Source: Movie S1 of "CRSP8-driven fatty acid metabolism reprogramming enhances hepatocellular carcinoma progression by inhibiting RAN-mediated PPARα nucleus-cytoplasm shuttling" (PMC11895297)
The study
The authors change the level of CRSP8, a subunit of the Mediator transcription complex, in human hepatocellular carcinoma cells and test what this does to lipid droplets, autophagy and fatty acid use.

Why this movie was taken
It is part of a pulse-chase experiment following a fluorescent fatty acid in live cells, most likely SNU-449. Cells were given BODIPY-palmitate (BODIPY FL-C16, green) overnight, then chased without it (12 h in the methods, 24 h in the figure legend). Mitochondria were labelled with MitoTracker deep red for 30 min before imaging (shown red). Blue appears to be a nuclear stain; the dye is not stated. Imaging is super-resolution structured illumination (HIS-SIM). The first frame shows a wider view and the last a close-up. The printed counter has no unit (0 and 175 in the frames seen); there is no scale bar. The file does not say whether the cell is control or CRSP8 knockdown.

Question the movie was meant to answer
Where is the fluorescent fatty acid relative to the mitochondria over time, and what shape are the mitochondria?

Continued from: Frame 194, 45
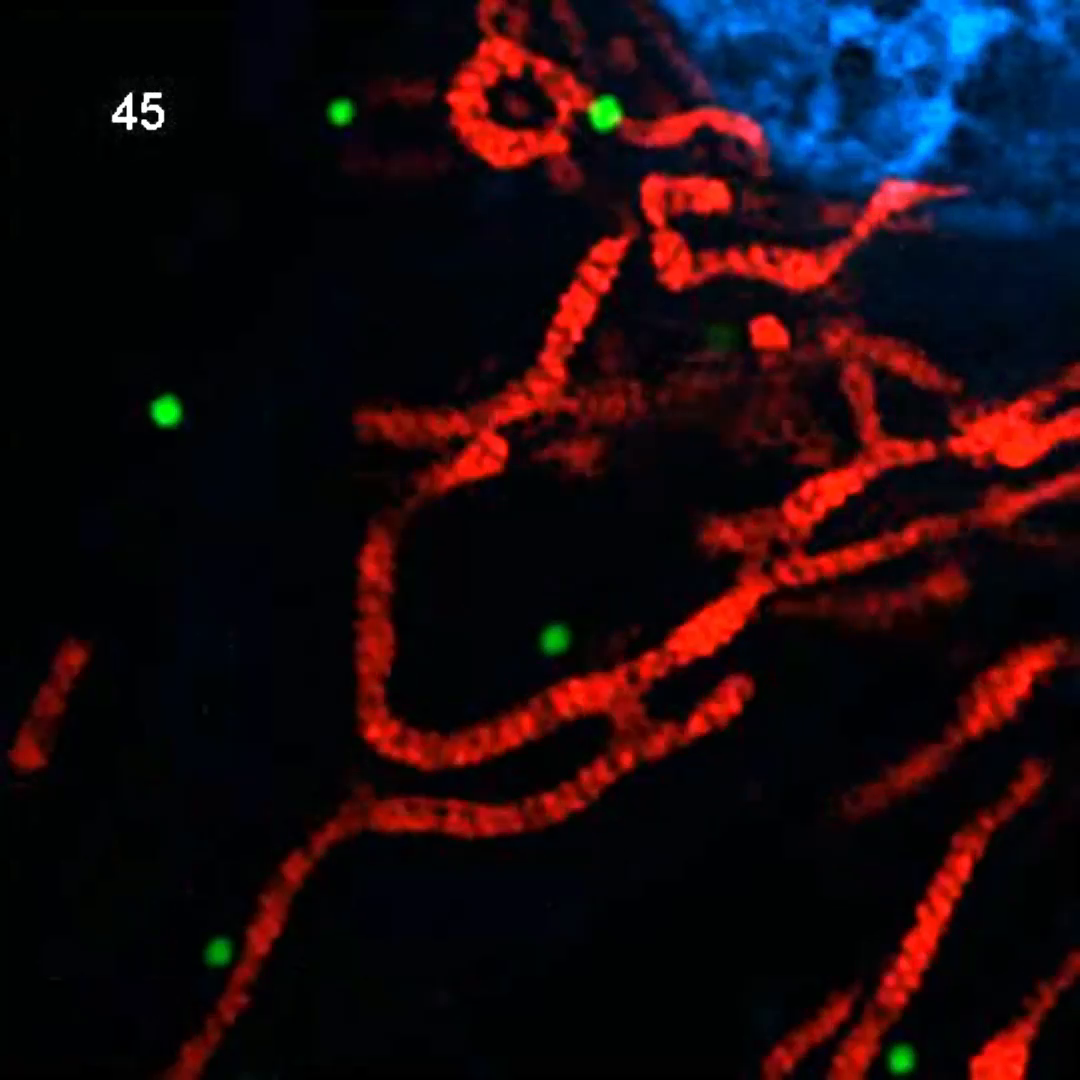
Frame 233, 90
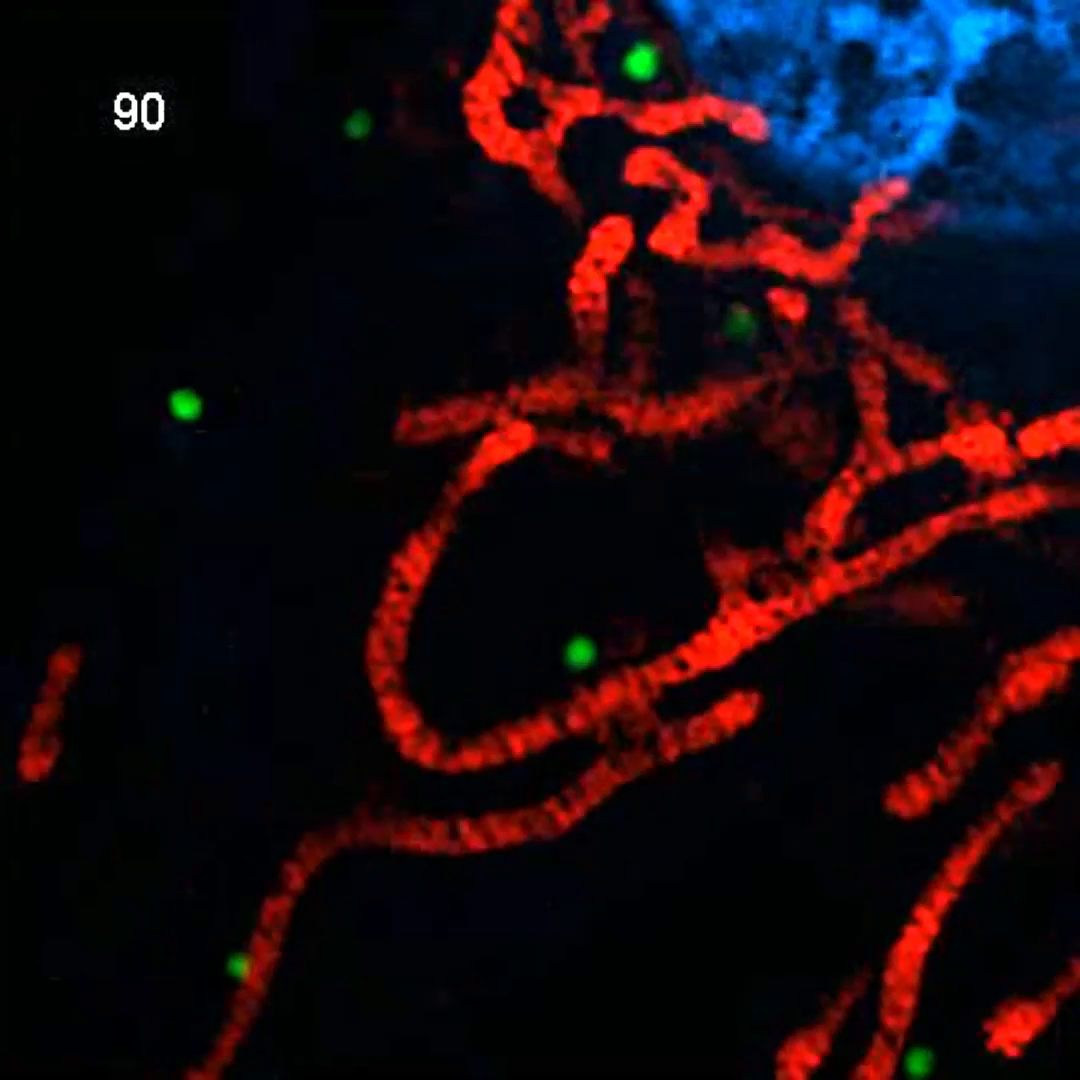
The mitochondria are completing one connection while a short piece changes partners and returns. The elongating mitochondrion now forms the upper end of the bent tubule, making a smooth arc from about clock 65, so it has probably fused there; the sharp bend also rounds out, as if a local pull had eased. Beside the nucleus, the end of the folded mitochondrion becomes a rounded piece around 60, set off from the rest of its tubule. By 65-70 this piece looks continuous with the banded tubule, by 75 a gap divides them, and by 85-90 the piece meets its former tubule again. Kiss-and-run fusion, seen as fusion followed by fission in other human cells (PMC3359327), could do this, though simple contact needs no membrane mixing. The banded tubule's base dims at 85-90, through thinning or tilting out of focus.

The BODIPY-palmitate punctum in the ring's gap moves toward the nucleus by 50, and a faint connection between the ring and its arm returns, becoming solid by 70. That is either rejoining or a return to focus. Farther out, another punctum overlaps the long lower tubule from 80, without visible label spreading into it.

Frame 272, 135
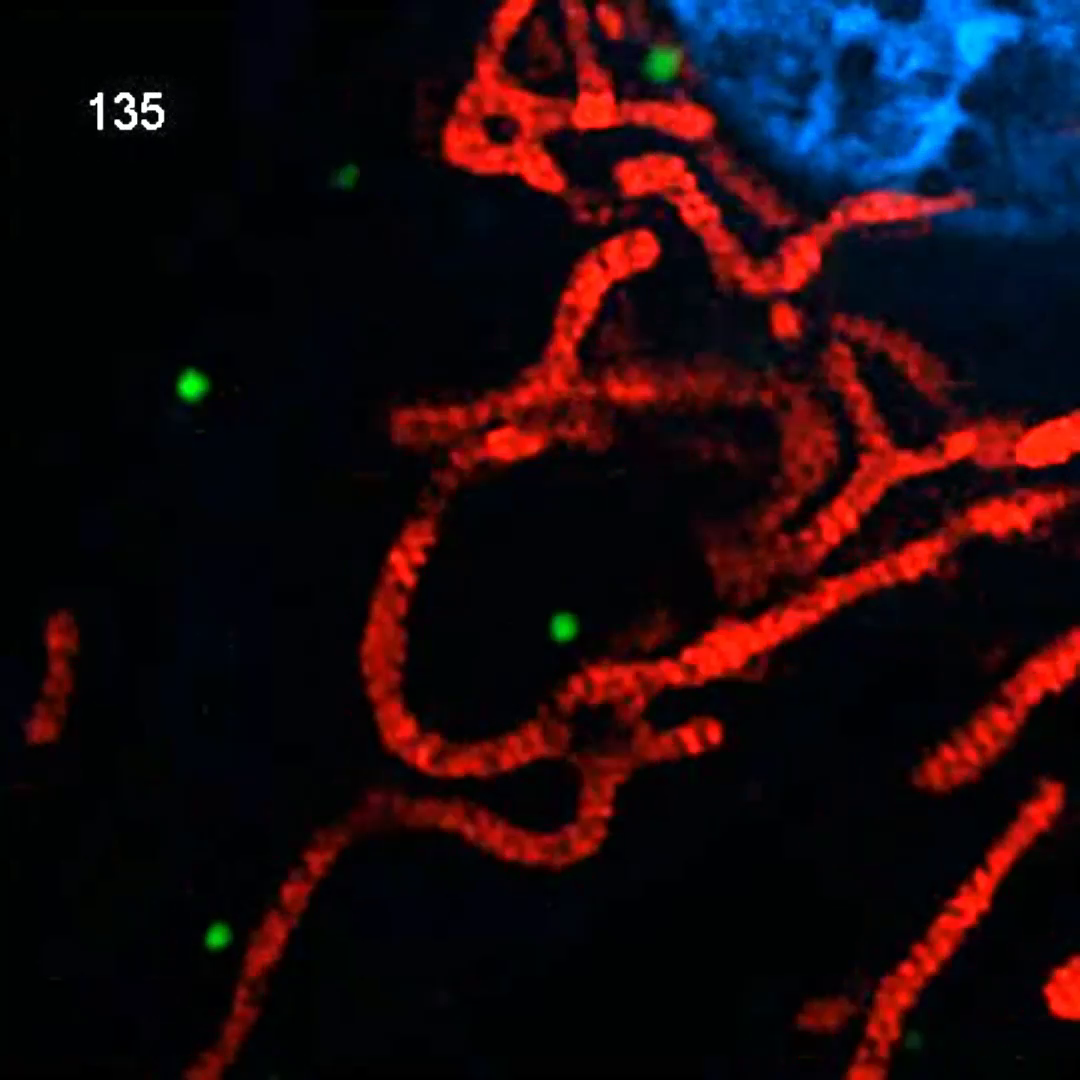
The mitochondrial network is now bending under local force while its junctions hold. The long lower tubule, smooth at clock 90, begins to bow by 95-100, forms a sharp V by 110 that lasts to about 120, and rounds into a U by 135. The short bridge to the bent tubule holds and opens into a small loop by about 105. A motor pulling at one point, then letting go, would explain the sharp bend and its softening; compression of a tethered tubule could do the same. Beside the nucleus, the folded mitochondrion straightens into a smooth V by about 110. The banded tubule's base is visible again from 95, so its earlier dimming was probably focus. Its tip later curls toward the nucleus without joining.

The BODIPY-palmitate punctum on the long tubule separates from it by about 110, leaving no visible label behind: another contact without detectable transfer. Farther out, a punctum jumps toward the nucleus at 115 and is back near its start by 125, and the one in the bend moves outward at 120 and returns by 135. Their different directions rule out drift and suggest short bidirectional runs, though a swap of neighbouring puncta is possible. A fainter punctum near the nucleus disappears by 120, through focus, bleaching or turnover.

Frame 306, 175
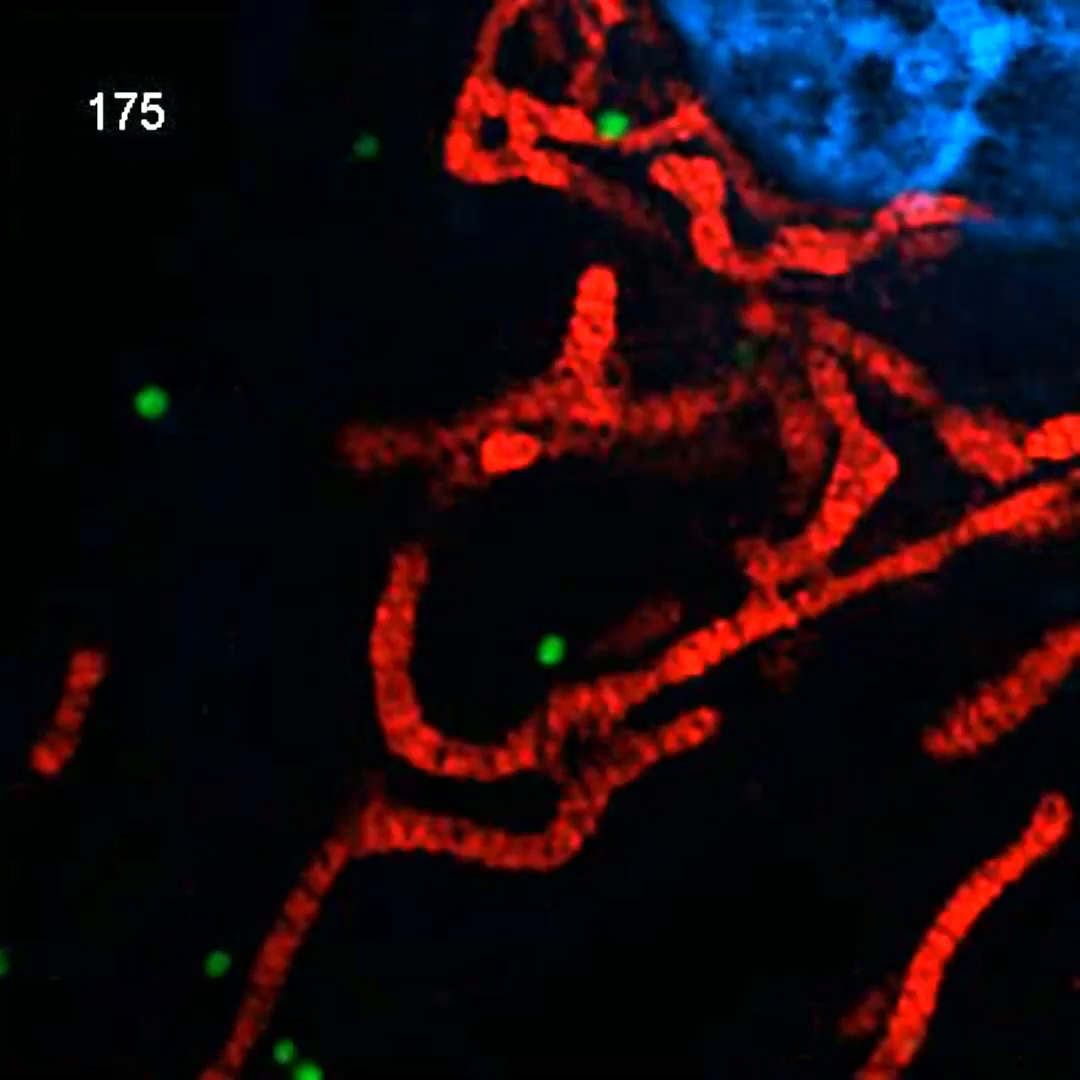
The mitochondrial network gives its clearest sign of fission so far. The Y-shaped mitochondrion below the nucleus keeps its outward arm until 155; by 160 a gap separates a stub from the remaining tubule, both still sharp, and by 175 the stub has shrunk into a rounded elbow. DRP1 constriction followed by relaxation of the cut end would explain this better than focus loss. The neighbouring tubule then reaches toward the freed end, while the Y's lower end seems to touch the long tubule, so partners are probably being exchanged.

The upper arc also thins to a faint neck from 155 and opens by 170, leaving a compact mitochondrion at its top. The fusion inferred around 65 was therefore reversible, or only contact, unless the join has tilted out of focus.

The BODIPY-palmitate punctum that had sat in the ring's gap, and then near the nuclear edge, comes back to the ring's arm by 165-175. The arm bows around it, and no MitoTracker shows at its centre, so it is pressed against the mitochondrion, perhaps tethered, with no visible label inside. The faint punctum that vanished by 120 is visible again from 165, so focus rather than fat use explains its loss. Most visible fatty acid remains outside mitochondria.

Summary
This liver cancer cell took up BODIPY-palmitate overnight and was then chased without it. Cells normally store such fatty acid in lipid droplets, and lipases or lysosomes release it for mitochondrial import through CPT1. From clock 0 to 175 (no unit given), most label stays in discrete puncta, probably droplets, though some could be lysosomes. Some puncta run, return or pause beside mitochondria, while those over the nucleus hardly shift. Visible label in the whole-cell view falls to roughly a third or less while mitochondria stay bright and sharp, so bleaching or turnover is likelier than a general focus loss.

The mitochondria stay mainly tubular while remodelling. Beside the nucleus, a tubule from a swollen mitochondrion joins a bulb-shaped neighbour by 20, switches to a looped one by 65-70 and returns to the bulb by 125-130. Below the nucleus, the arm of a curved mitochondrion extends to a junction by 150. The close-up replays the same interval, so its events are not an independent repeat. There, a bent tubule gains an upper end by 65 and loses it by 170, another tubule buckles at 110-120 and relaxes, and a branch separates by 160. Balanced fusion and fission, with motor pulling, would explain this, although focus and overlap remain alternatives.

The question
The movie answers partly. Most visible BODIPY-palmitate lies outside mitochondria in both views at 0, 90 and 175; in the close-up, only about 3% of punctum sightings fall on MitoTracker signal, although several puncta touch it. One abuts the ring at clock 0, overlaps it at 15 and returns to its arm at 165-175; another overlaps the long tubule from 80 and leaves by 110. None visibly spreads label along a tubule. Mitochondria are mostly long, sometimes branched tubules, with short pieces and loops, and show no general fragmentation. The paper's companion cell has plumper, more crowded mitochondria, with more puncta overlapping them, partly because mitochondria fill more of that field. The movie cannot exclude import of dim or diluted label, or measure oxidation. With one cell per movie and the condition unstated here, it says nothing about what CRSP8 does.

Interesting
First, mitochondrial junctions often look temporary, as in the tubule that leaves the bulb and returns to it by 125-130 and the arc that closes by 65 and opens by 170. Kiss-and-run fusion, known in other cells (PMC3359327), could share contents without lasting merger. I am moderately sure the joins are transient, but not that membranes fuse. Photoactivating a matrix GFP in one mitochondrion, with volumetric imaging, would test mixing.

Second, puncta pause at mitochondria and leave, and one sits in the ring's gap at 25-45, then returns to the same arm by 165. These could be tethered droplets, lysosomes at a division site or chance encounters; contact is fairly clear, function uncertain. Droplet and lysosome markers, dwell times compared with randomised positions, and PLIN5 or CPT1 perturbation would help.

Third, one tubule buckles to a sharp V at 110-120, then relaxes with its bridge intact. A local motor pull is plausible, compression equally possible; the bending itself is clear. Imaging microtubules, actin and ER, then acutely inhibiting motors or depolymerising either filament system, would distinguish these.

